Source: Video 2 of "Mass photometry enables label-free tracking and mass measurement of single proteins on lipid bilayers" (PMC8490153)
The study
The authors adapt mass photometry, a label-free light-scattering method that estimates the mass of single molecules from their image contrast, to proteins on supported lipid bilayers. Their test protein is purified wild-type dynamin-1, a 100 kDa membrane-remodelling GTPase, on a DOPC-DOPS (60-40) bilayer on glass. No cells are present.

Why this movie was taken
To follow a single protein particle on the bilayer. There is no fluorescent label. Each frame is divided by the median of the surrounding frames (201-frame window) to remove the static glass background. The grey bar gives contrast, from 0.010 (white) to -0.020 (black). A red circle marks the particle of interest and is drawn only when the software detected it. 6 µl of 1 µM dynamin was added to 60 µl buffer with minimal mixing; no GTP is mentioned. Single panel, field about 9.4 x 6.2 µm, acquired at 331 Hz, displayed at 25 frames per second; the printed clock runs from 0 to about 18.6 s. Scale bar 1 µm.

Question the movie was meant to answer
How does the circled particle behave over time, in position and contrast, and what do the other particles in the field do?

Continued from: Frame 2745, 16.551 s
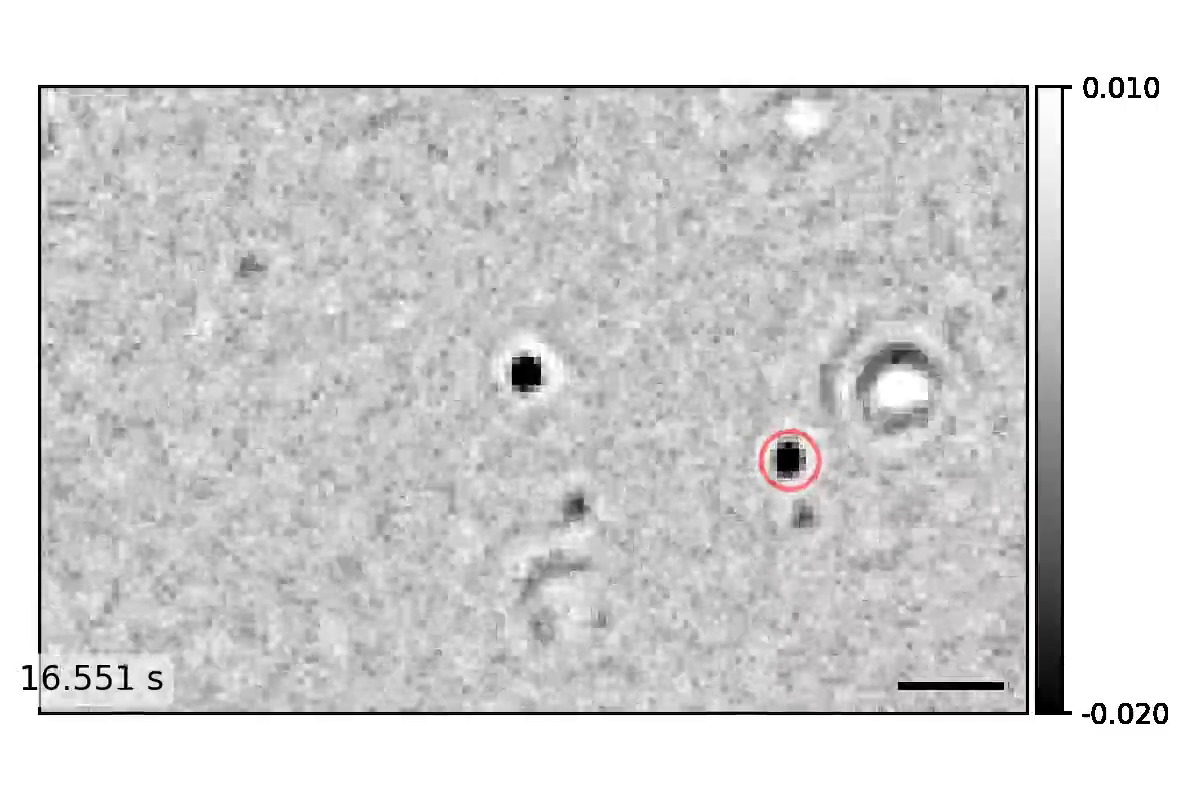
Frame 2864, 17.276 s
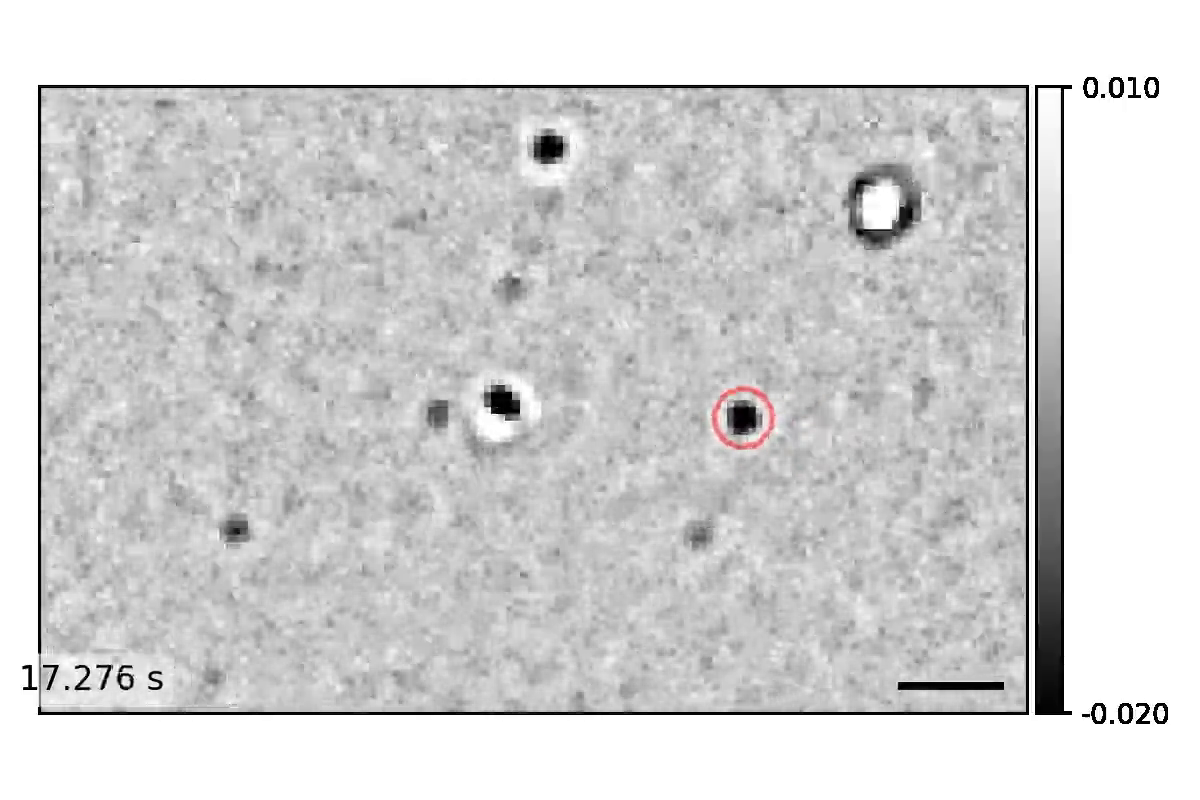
The circled dynamin complex keeps diffusing on the bilayer, at roughly 0.3–0.4 µm²/s. A faint neighbour closes to about 0.3 µm at 16.696 s and is gone from its side 36 ms later. The circled spot's dark core is no larger afterwards, so lasting capture of a sizeable partner is unlikely; release or diffusion away is simpler, though a very small gain would be hidden.

The heavy complex left of centre wanders about 0.7 µm and partly returns, at roughly 0.1 µm²/s. This favours slow or confined diffusion over rigid pinning, and the bright crescent beside it is probably its own median background. Another heavy complex enters from the upper edge and drifts inward, which supports lateral arrival. Light complexes are now more numerous than earlier, probably as more dynamin reaches this patch of bilayer.

Bright, ringed objects keep appearing for 0.1–0.2 s, with a dark core at some moments, and one apparently jumps over 1 µm between 17.24 and 17.276 s. That is too fast for the bound complexes and again fits vesicles or aggregates in solution.

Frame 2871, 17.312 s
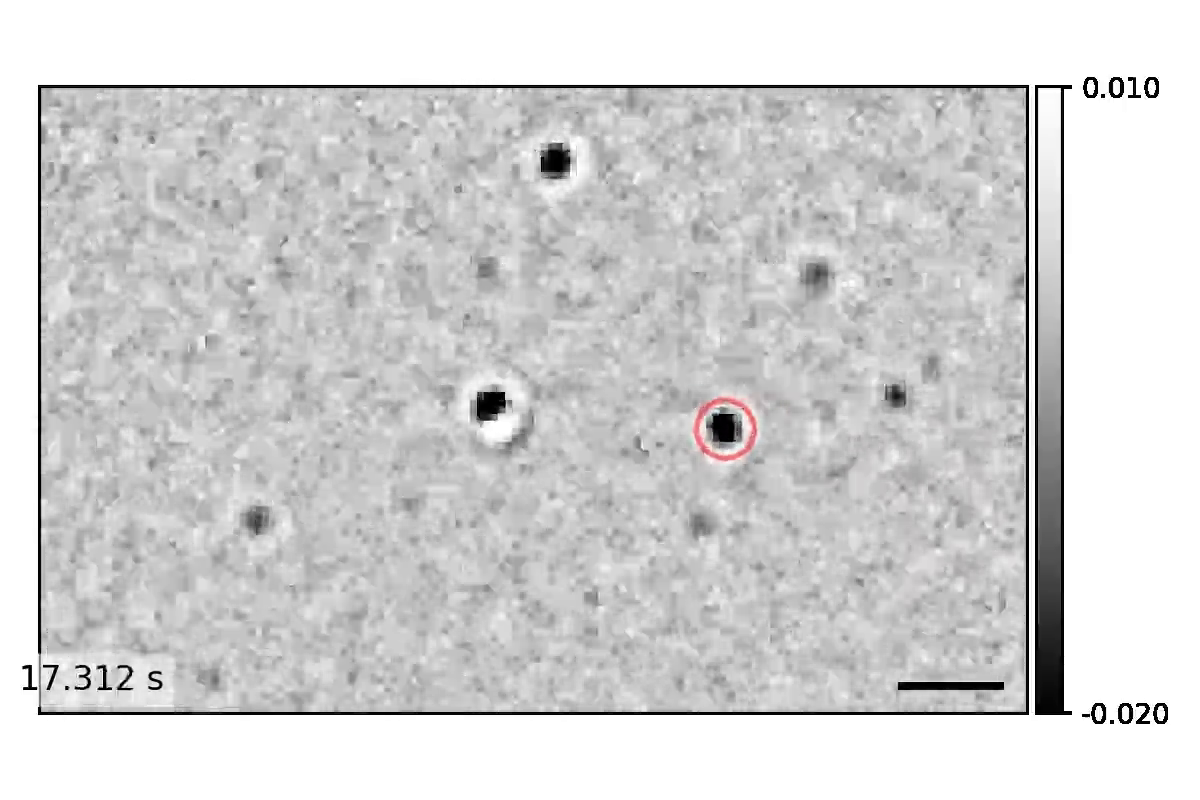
The circled dynamin complex takes an ordinary diffusive step of about 0.2 µm in 36 ms, which again fits roughly 0.3 µm²/s. The agreement between short and long sampling intervals suggests free diffusion rather than tight trapping. Three lighter complexes shift 0.1–0.3 µm, a similar rate, while the heavy left-hand one moves only about 0.1 µm and stays slow.

A light complex about 0.6 µm from that heavy one is no longer beside it. Unbinding, a longer step or capture could explain this, since the saturated spot would hide added mass.

The bright, ringed object has gone, and a diffuse dark spot lies about 0.9 µm from its last site. If this is the same object, it moved at several µm²/s, which suits a roughly 0.1 µm vesicle in solution with height-dependent contrast, though identity is unproven.

A compact light complex also appears more than 1 µm from the nearest edge, so it may have just bound from solution.

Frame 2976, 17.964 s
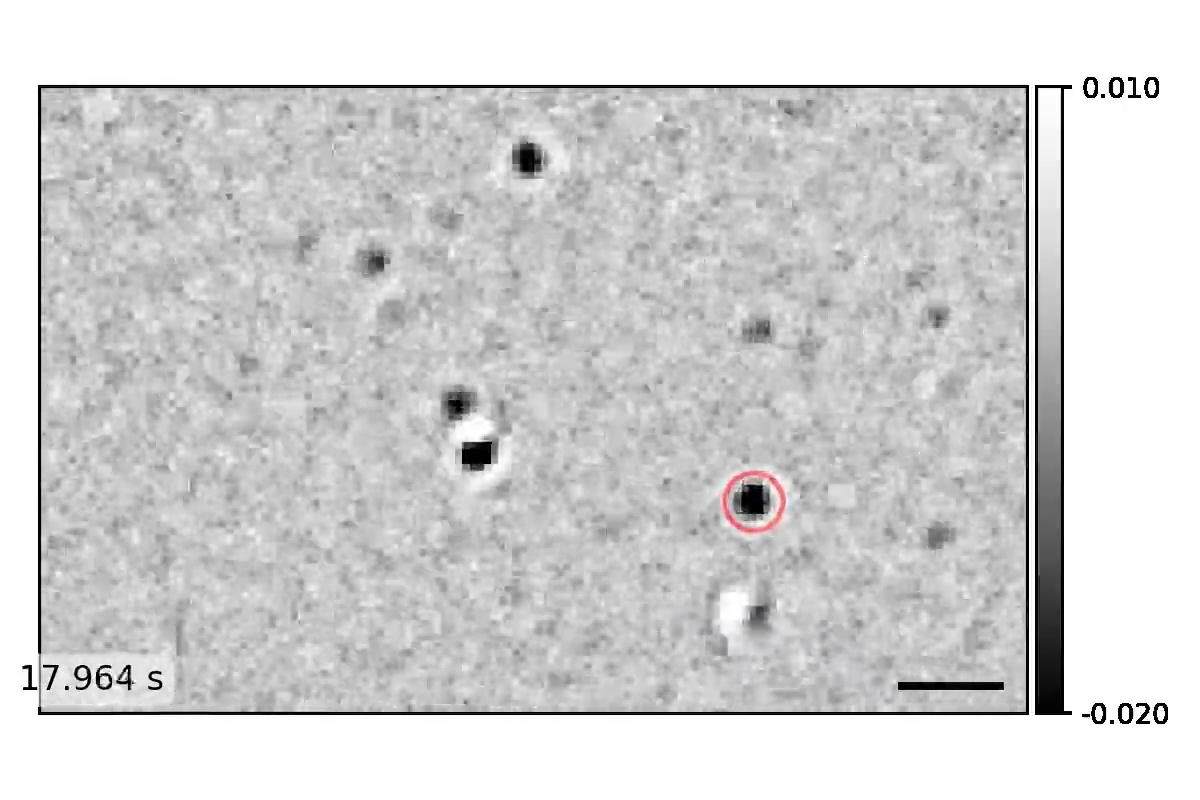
The circled dynamin complex stalls on the bilayer, then diffuses again. From 17.385 to 17.602 s it stays within about 0.05 µm, in steps as small as 0.01 µm, where ordinary diffusion would carry it several times farther. By 17.638 s it has stepped 0.2 µm and wandering resumes. It was probably pinned briefly, by a membrane defect, the glass beneath, or extra lipid contacts; in simulations, a PH domain holding more lipids diffuses more slowly (PMC5249258). Its dark core shrinks by about a quarter meanwhile and recovers afterwards, more likely partial absorption into the background than subunits leaving and returning. Light complexes come within about 0.5 µm without visible joining.

Others stall too. A fairly light complex toward the nearer side edge stays within about 0.02 µm from 17.312 to 17.493 s, then moves on. The heavy left-hand complex pales by 17.385 s while holding at one site and then another 0.2 µm away, and is fully dark again by 17.746 s after stepping off. Its own signal probably entered the background, since so many subunits would not leave and return this fast.

The upper heavy complex keeps moving meanwhile, at about 0.25 µm²/s, so the stalls are local. A bright-and-dark object near the circled complex at 17.964 s is probably passing in solution.

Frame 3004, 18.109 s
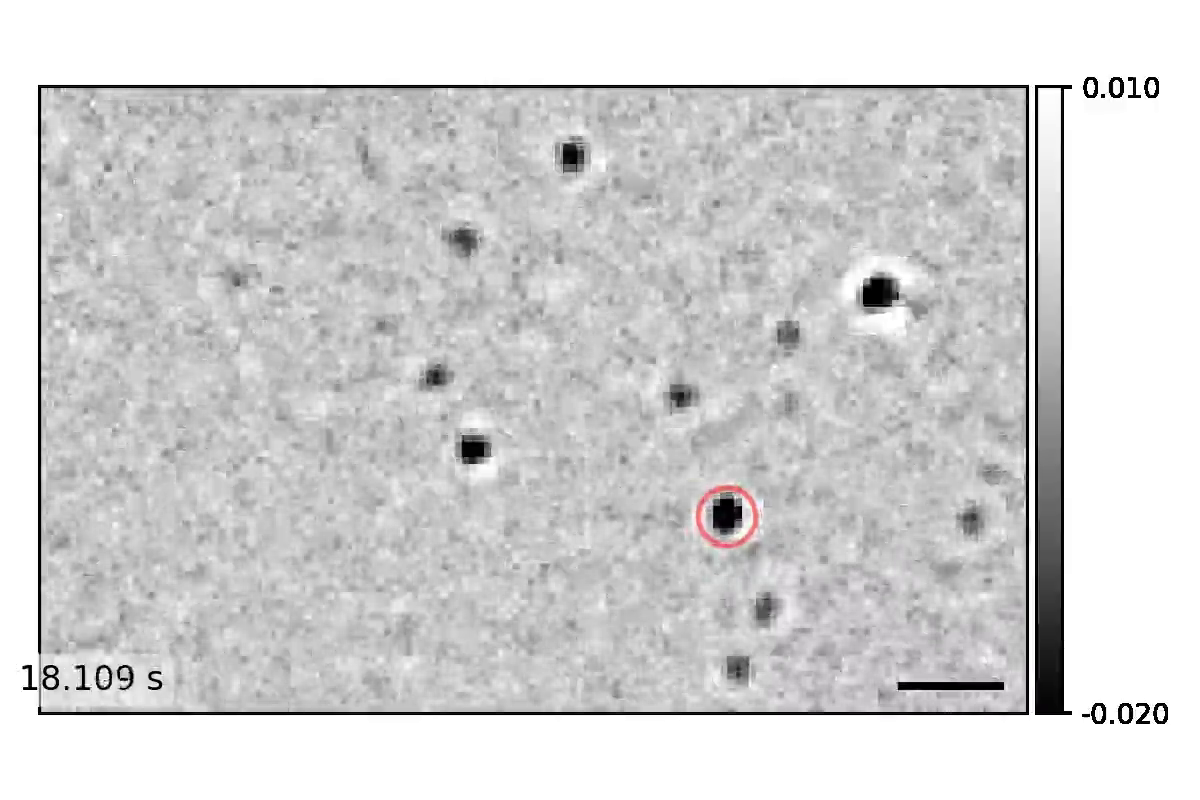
The circled dynamin complex stays bound and diffuses at its usual pace, taking steps of about 0.1–0.26 µm per 36 ms. This gives 0.3 µm²/s, and its spot remains saturated dark. Two lighter complexes lie 0.7–0.8 µm from it at 18.036 s. One has no counterpart at its site 36 ms before or after and lies well inside the field, so it probably touched the bilayer only briefly. Small oligomers may unbind sooner because fewer PH domains hold them, but a fast step is possible.

The heavy left-hand complex moves less than 0.1 µm, consistent with transient pinning. Its lighter neighbour ranges 0.4–0.8 µm away without joining; ordinary diffusion explains this without a tether. The upper heavy complex gives about 0.35 µm²/s, so it is as mobile as the circled one.

A very dark, haloed object appears at upper right, over 1 µm from any edge, only at 18.109 s. Arrival from solution is likely, probably as a vesicle or aggregate; stable binding is unproven.

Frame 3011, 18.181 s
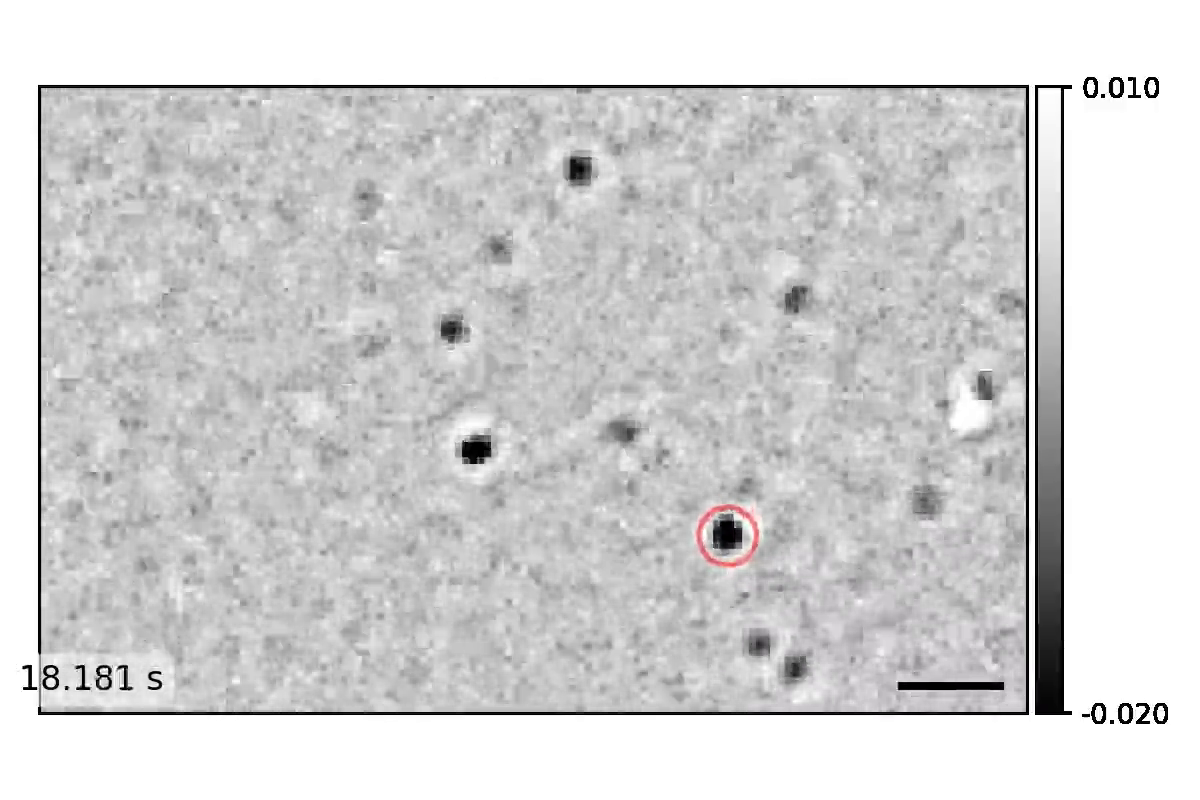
The dynamin complexes keep meeting and parting on the bilayer. Near the lower edge, two light complexes about 0.65 µm apart merge into one elongated spot at 18.145 s, then resolve again by 18.181 s, about 0.4 µm apart. They probably came within optical resolution without forming a lasting stalk contact, though molecular touching is unproven and exchange between them can't be excluded.

The circled complex stays bound and saturated dark. Its 0.2 and 0.3 µm steps give roughly 0.4 µm²/s, its usual pace.

The heavy left-hand complex moves less than 0.1 µm again, while its lighter neighbour drifts to about 1.15 µm away, further weakening the case for a tether. The upper heavy complex also takes short steps, but two are too few to call it slow.

The haloed object at upper right travels about 0.75 then 1.0 µm, becoming striped and then mostly bright. That gives roughly 5 µm²/s, and with the contrast reversal it supports a vesicle or aggregate moving through solution at changing height, rather than membrane-bound dynamin.

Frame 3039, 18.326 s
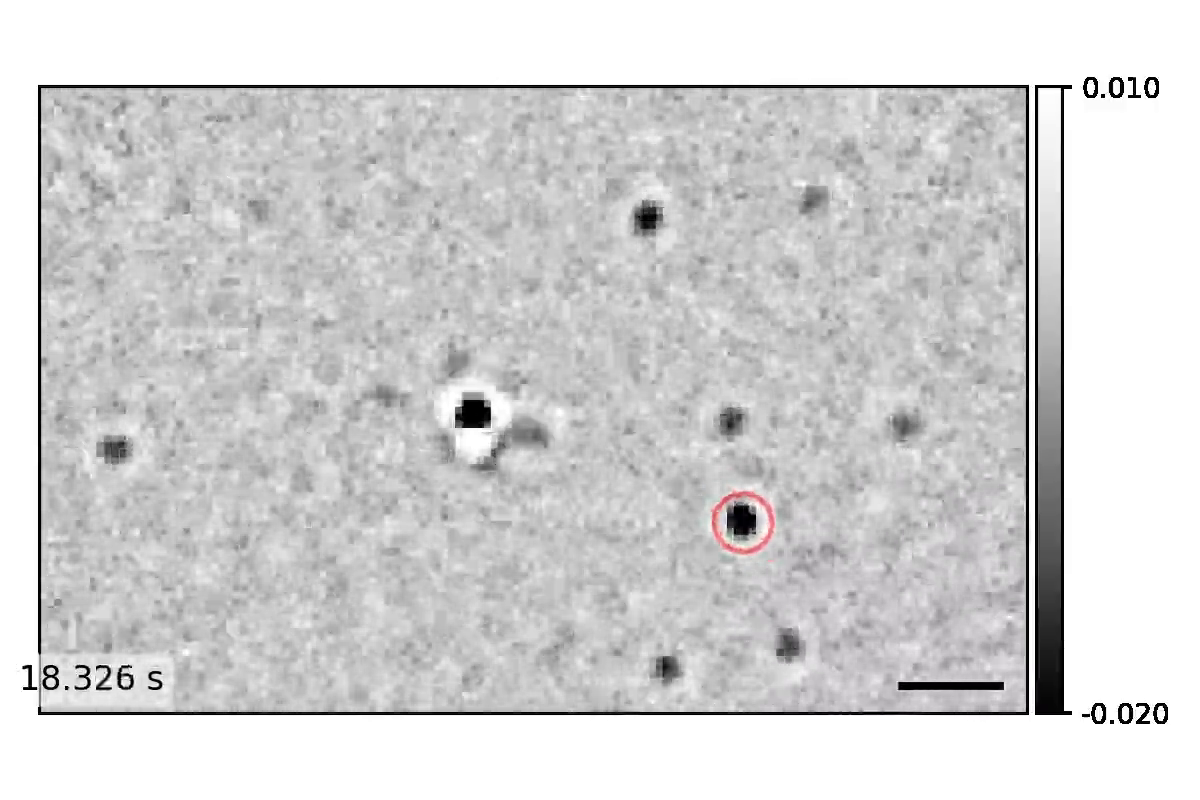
The dynamin complexes keep diffusing and parting, while a heavy object apparently arrives from solution beside the left-hand complex. At 18.254 s it has a bright core and dark rim, and by 18.290 s two saturated, haloed spots lie about 0.5 µm apart. One remains at 18.326 s. The reversal and rapid loss again suggest a vesicle or aggregate changing height, rather than an assembly splitting; brief contact is possible but capture is hidden by saturation. A bright patch persists where the heavy complex dwelt before, probably its own median background as it steps away.

The circled complex stays bound and saturated dark, with steps up to 0.3 µm giving about 0.2 µm²/s. A lighter complex nearby recedes from 0.55 to 0.95 µm. The lower pair ends about 1.2 µm apart, if these are the same two, strengthening the reading of a passing encounter. The upper heavy complex moves at roughly 0.5 µm²/s, so high mass alone does not make it slow.

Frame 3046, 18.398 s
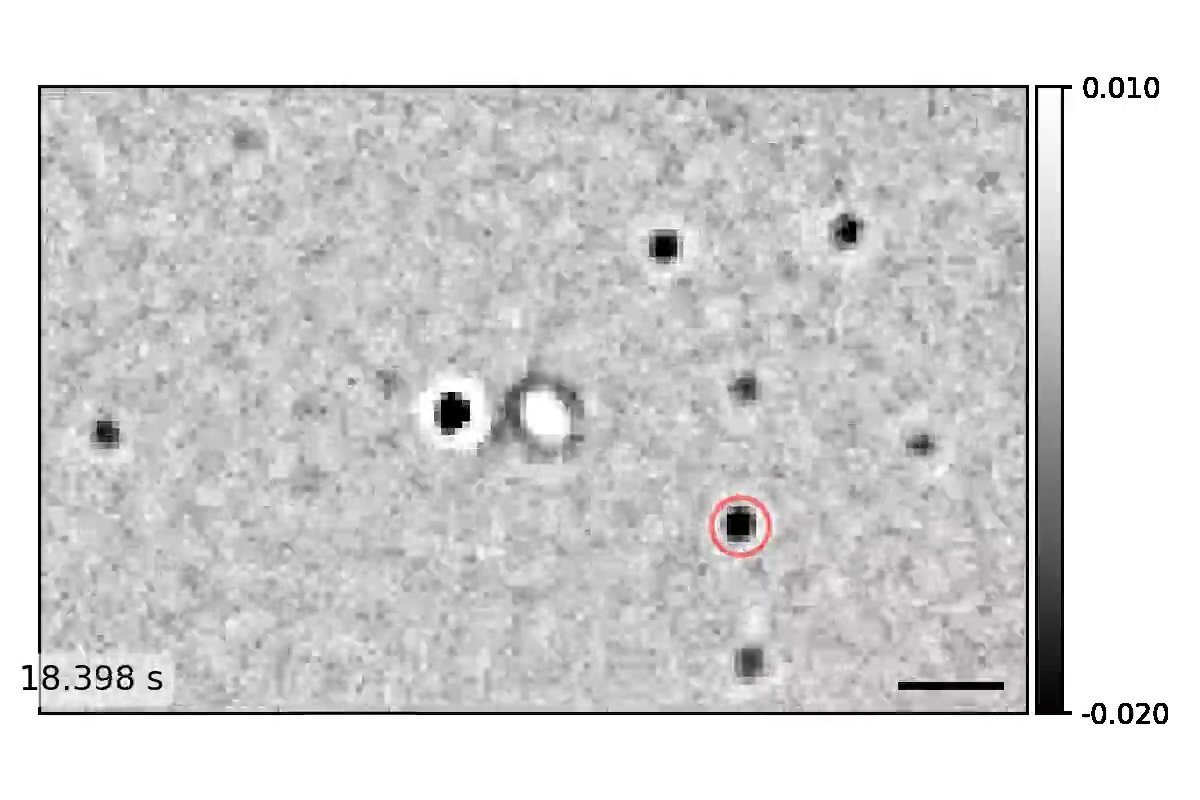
The circled dynamin complex is still bound and jittering by thermal motion. It steps about 0.14 µm and then nearly back, giving roughly 0.2 µm²/s, while its saturated spot shows no resolvable mass change. The lighter complex above it recedes from 0.95 to 1.3 µm, again without joining.

The object near the heavy left-hand complex was probably not captured. It is striped and bright about 1.5 µm away at 18.362 s, then ringed about 0.9 µm away at 18.398 s. Steps near 1 µm per 36 ms give roughly 7 µm²/s, again favouring a small vesicle or aggregate in solution. The heavy complex itself shifts only 0.2 µm.

At upper right, a light complex darkens strongly in the last frame. Gaining subunits is possible, but one frame cannot separate this from two complexes overlapping, a different particle, or background error. One of the lower pair disappears about 0.4 µm from the edge, by leaving view or unbinding.

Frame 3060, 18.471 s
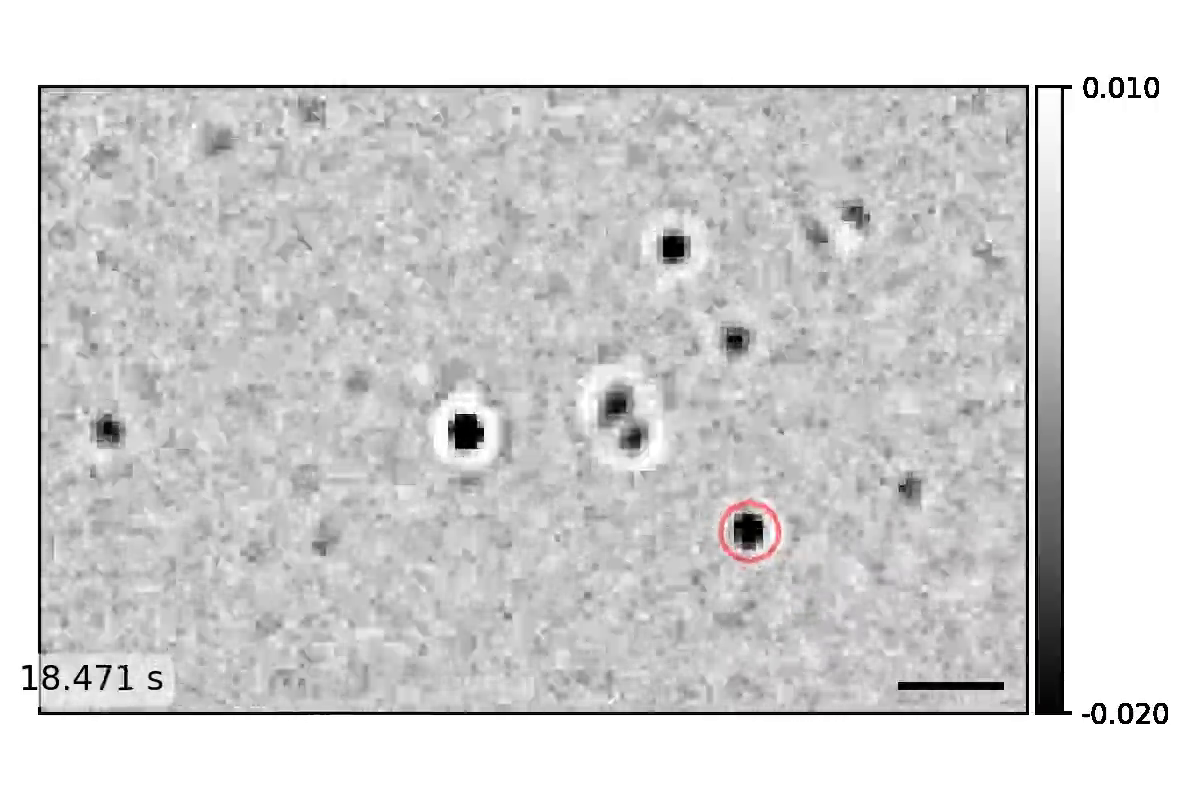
The circled dynamin complex remains bound and takes only 0.06–0.08 µm steps. Two steps are too few to show slowing, and its saturated spot still reveals no gain or loss of subunits. The heavy left-hand complex moves 0.28 and then 0.12 µm, about 0.3 µm²/s, so it isn't firmly pinned now.

At upper right, the spot that had darkened lengthens and pales, then gives way to two light complexes about 0.4 µm apart. This favours overlap over lasting subunit gain, although a brief assembly could have split.

A bright object with a dark arc comes within 0.65 µm of the circled complex at 18.435 s without visibly disturbing it. By 18.471 s, two dark spots share one halo about 1.5 µm away. If these and the earlier ringed object were one, a 2.2 µm jump would be too fast for a typical 0.1 µm vesicle, so several solution-borne particles are likelier.

The remaining lower complex fades, then disappears about 0.7 µm inside the field, so unbinding is more plausible than exit.

